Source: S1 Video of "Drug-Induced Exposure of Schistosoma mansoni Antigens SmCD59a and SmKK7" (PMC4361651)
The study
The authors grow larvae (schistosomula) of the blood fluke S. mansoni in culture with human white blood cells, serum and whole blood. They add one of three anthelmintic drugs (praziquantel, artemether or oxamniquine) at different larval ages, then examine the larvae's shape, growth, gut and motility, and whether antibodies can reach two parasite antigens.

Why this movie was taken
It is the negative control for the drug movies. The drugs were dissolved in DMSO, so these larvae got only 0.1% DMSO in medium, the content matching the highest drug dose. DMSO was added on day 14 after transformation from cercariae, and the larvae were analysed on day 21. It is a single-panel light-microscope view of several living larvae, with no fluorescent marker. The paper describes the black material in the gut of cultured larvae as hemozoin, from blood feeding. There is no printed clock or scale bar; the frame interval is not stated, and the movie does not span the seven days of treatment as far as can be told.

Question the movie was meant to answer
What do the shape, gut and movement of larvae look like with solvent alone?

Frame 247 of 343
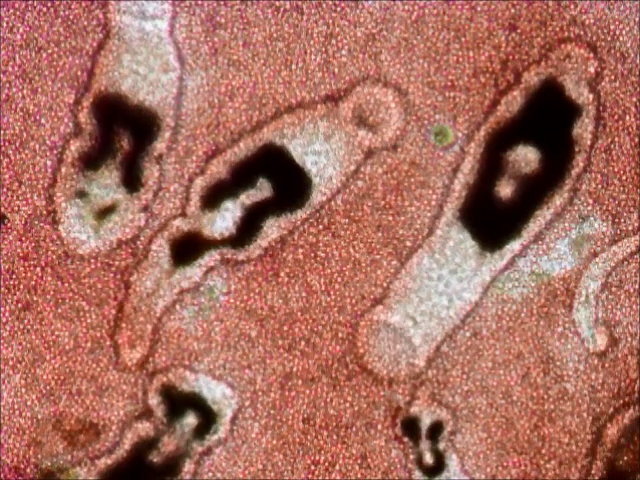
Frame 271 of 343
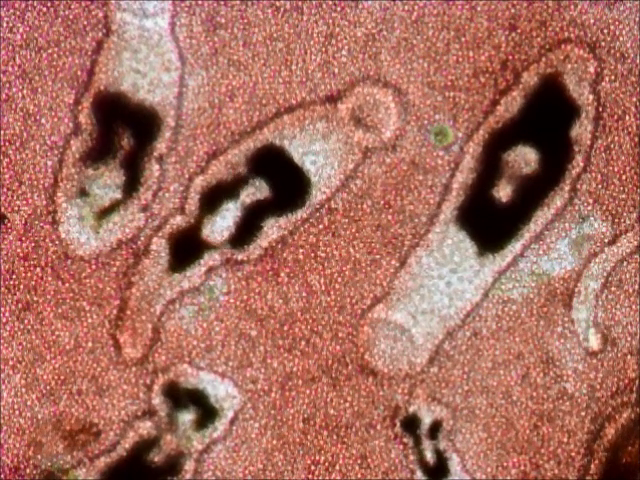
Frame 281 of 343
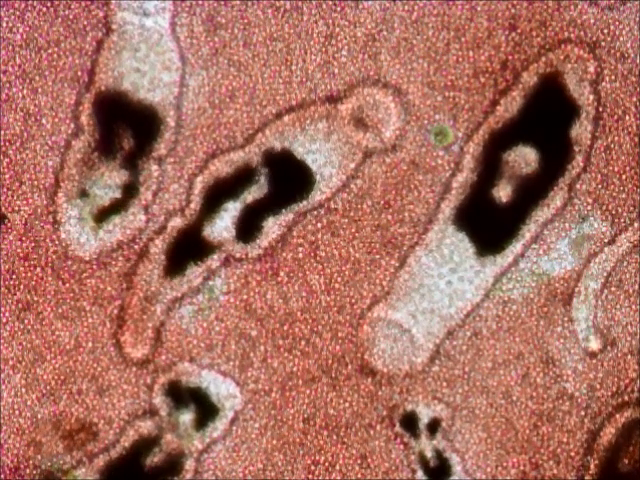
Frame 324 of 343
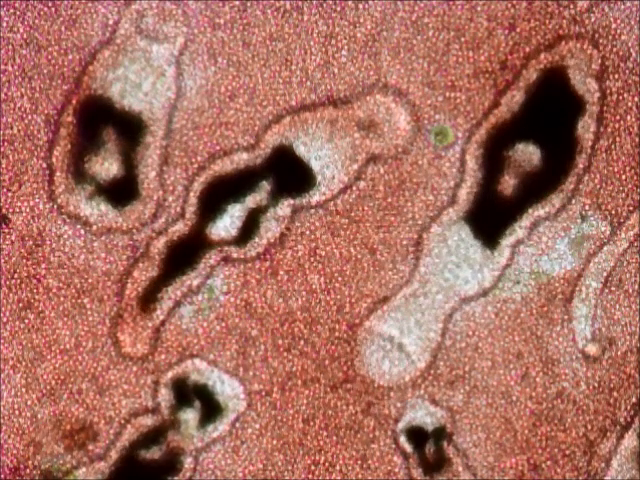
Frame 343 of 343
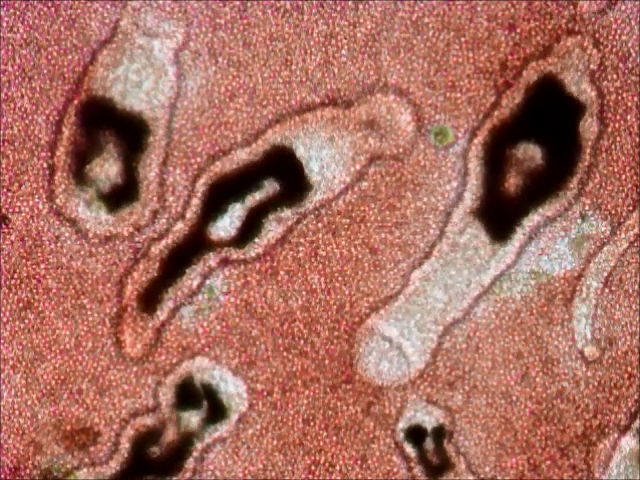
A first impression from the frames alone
Opposite-direction flow in the two caeca, as if contents circulate round the gut ring. Seen: one caecum sends a separated block of hemozoin tailward to the plug (255-271), while the opposite caecum loses its link to the plug. Later the feeding caecum stays joined to the growing tail stem. The opposite caecum then breaks from the front mass, and a small clump starting at the junction end grows headward until it rejoins (303-343). Known: the schistosome gut is a blind sac, and in adults the caeca rejoin. Inference: the looped section can act as a mixing circuit, down one limb and up the other, re-exposing blood to gut enzymes without a second opening. Tilt is less likely because changes are sequential within each limb while the body outline stays similar. The background describes gut contents, not branch-specific transport.

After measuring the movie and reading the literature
Larval gut limbs squeeze headward in turn
In one young blood fluke, pinches moved toward the head along one gut branch and then the other, so black gut contents briefly went down one branch and up the other, but steady circulation was not shown and the body wall moved inward with at least one of the pinches.

Two tests the circulation idea needs cannot be run on this movie: following a tracer through the rear junction, and imaging the gut in depth. A third, whether the body wall is quiet while the gut pinches, came out against a purely gut-driven reading.

A schistosome has no anus. Its gut forks into two limbs that later rejoin and continue as one blind stem. The source paper reports this fusion in half its day-21 larvae, and the central larva has such a ring.

Most of the first reader's events are there. From about frame 268 the lower-right limb loses its black link to the tail plug. While it is cut, the upper-left limb and the stem gain black area and the lower-right limb loses it, so the only in-plane route into the stem is tailward down the upper-left limb. From about 302 the lower-right limb is cut from the front, and a clump at its rear grows about fivefold at a strict threshold before rejoining at 331. At first its darkest link is to the junction; by 314-318 it is to the front, so the source of later growth is open. The block said to move tailward at 255-271 mostly widens in place.

The kymographs add that the pinch moves headward in 2 of 2 limbs during 256-330, at 1.3 and 1.2 px per frame, the lower-right limb about 60 frames later. The upper-left limb's pinch is shallow for most of its travel, and an earlier gap in that limb moved tailward. In the right larva, headward steps are tracked only in pieces, and the upper-left larva shows a pinch without clear headward travel.

A steady circuit is not supported. Just before, the lower-right limb was the tailward feeder, the reverse sense, and earlier still stem contents moved headward. What is seen is shuttling, with one transient opposite-direction transfer of less than a lap.

The cause is untested. On the lower-right side the body margin moves in as the lumen thins (r = 0.66), though usually by much less than the lumen. Body-wall squeezing may explain the pinches. Rolling may contribute: total black area drifts up by almost a fifth. Only about 25 distinct images cover 247-343.

The paper's figures of this experiment, Figs 1-3, are stills and the text passages do not mention gut flow. Drug-treated larvae had no ring guts. The nearest known result is reversing peristalsis in the looped blind gut of polyclad flatworms. What remains is one larva of a schistosome with limbs pinched in turn: a new case of a known kind, of modest interest.

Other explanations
(a) Steady or repeated net circulation (about 7%). For: in 268-330 the sequence fits B to front to A to stem to B. Against: opposite sense just before, less than one lap, late clump growth possibly from the front, no tracer.
(b) Rolling, tilt or focus change as main cause (about 13%). For: total black area not conserved; pale-island bright area varies 960-1605 px. Against: gaps progress along one limb while the outline changes little.
(c) Body-wall squeezing alone drives the pinches (about 50%; this is a version of the best explanation, not exclusive of it). For: on the B side the body margin moves in when the lumen thins, r = 0.66 over s 150-223, 19 frames; other pinches go with visible body narrowing. Against: the margin moves only a few px at most gaps (for example 93-95 to 91 at s 190 while the lumen goes 25 to 8 in 268-302). This weakens my earlier statement that the lumen collapses with no matching body narrowing.
(d) Repeated-frame or compression artefact (<3%): frames repeat, but the sequence spans many distinct updates.

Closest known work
Nearest: PMC11658467 (opened by keyword). Polyclad flatworms with blind sacs, simple circulative loops and branches; dyed food moves by peristalsis first one way, then the other. Same: reversing peristalsis in a blind flatworm gut with loops. Differs: free-living, tracer used, no paired caeca. Left as new: the two limbs of a schistosome larva's ring pinched one after the other, in one larva.
PMC4133383 (opened by keyword): adult schistosome caeca bifurcate, reunite and end blindly; esophageal peristalsis; intense anterior-gut activity before regurgitation. No caecal wave direction in passages read.
PMC3723592 (opened by keyword): adult feeding movies, esophageal peristalsis, no reverse peristalsis seen. Not caeca or larvae.
PMC6375649 (opened by keyword): cultured larvae, gut fusion; no gut motility in passages read.
PMC9492717 (abstract only): reciprocating gut flow and mixing in C. elegans; different animal.

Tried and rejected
Area mass balance for net circulation: one flux stays free unless a link is broken, and total area is not conserved. Single-threshold isolation: replaced by several thresholds and a darkest-path test, which disagree after frame 314. First automatic pinch picking in the right larva included off-gut zeros; repeated per side, many points lay at window edges and were discarded. First body-margin trace hugged the gut edge (its r = 0.77 is discarded); retraced on the outer outline, r = 0.66. The margin was not measured on the A side, which is near the edge of the straightened strip. Drug movies: no ring guts. Literature searches on schistosome gut peristalsis gave no direct report.

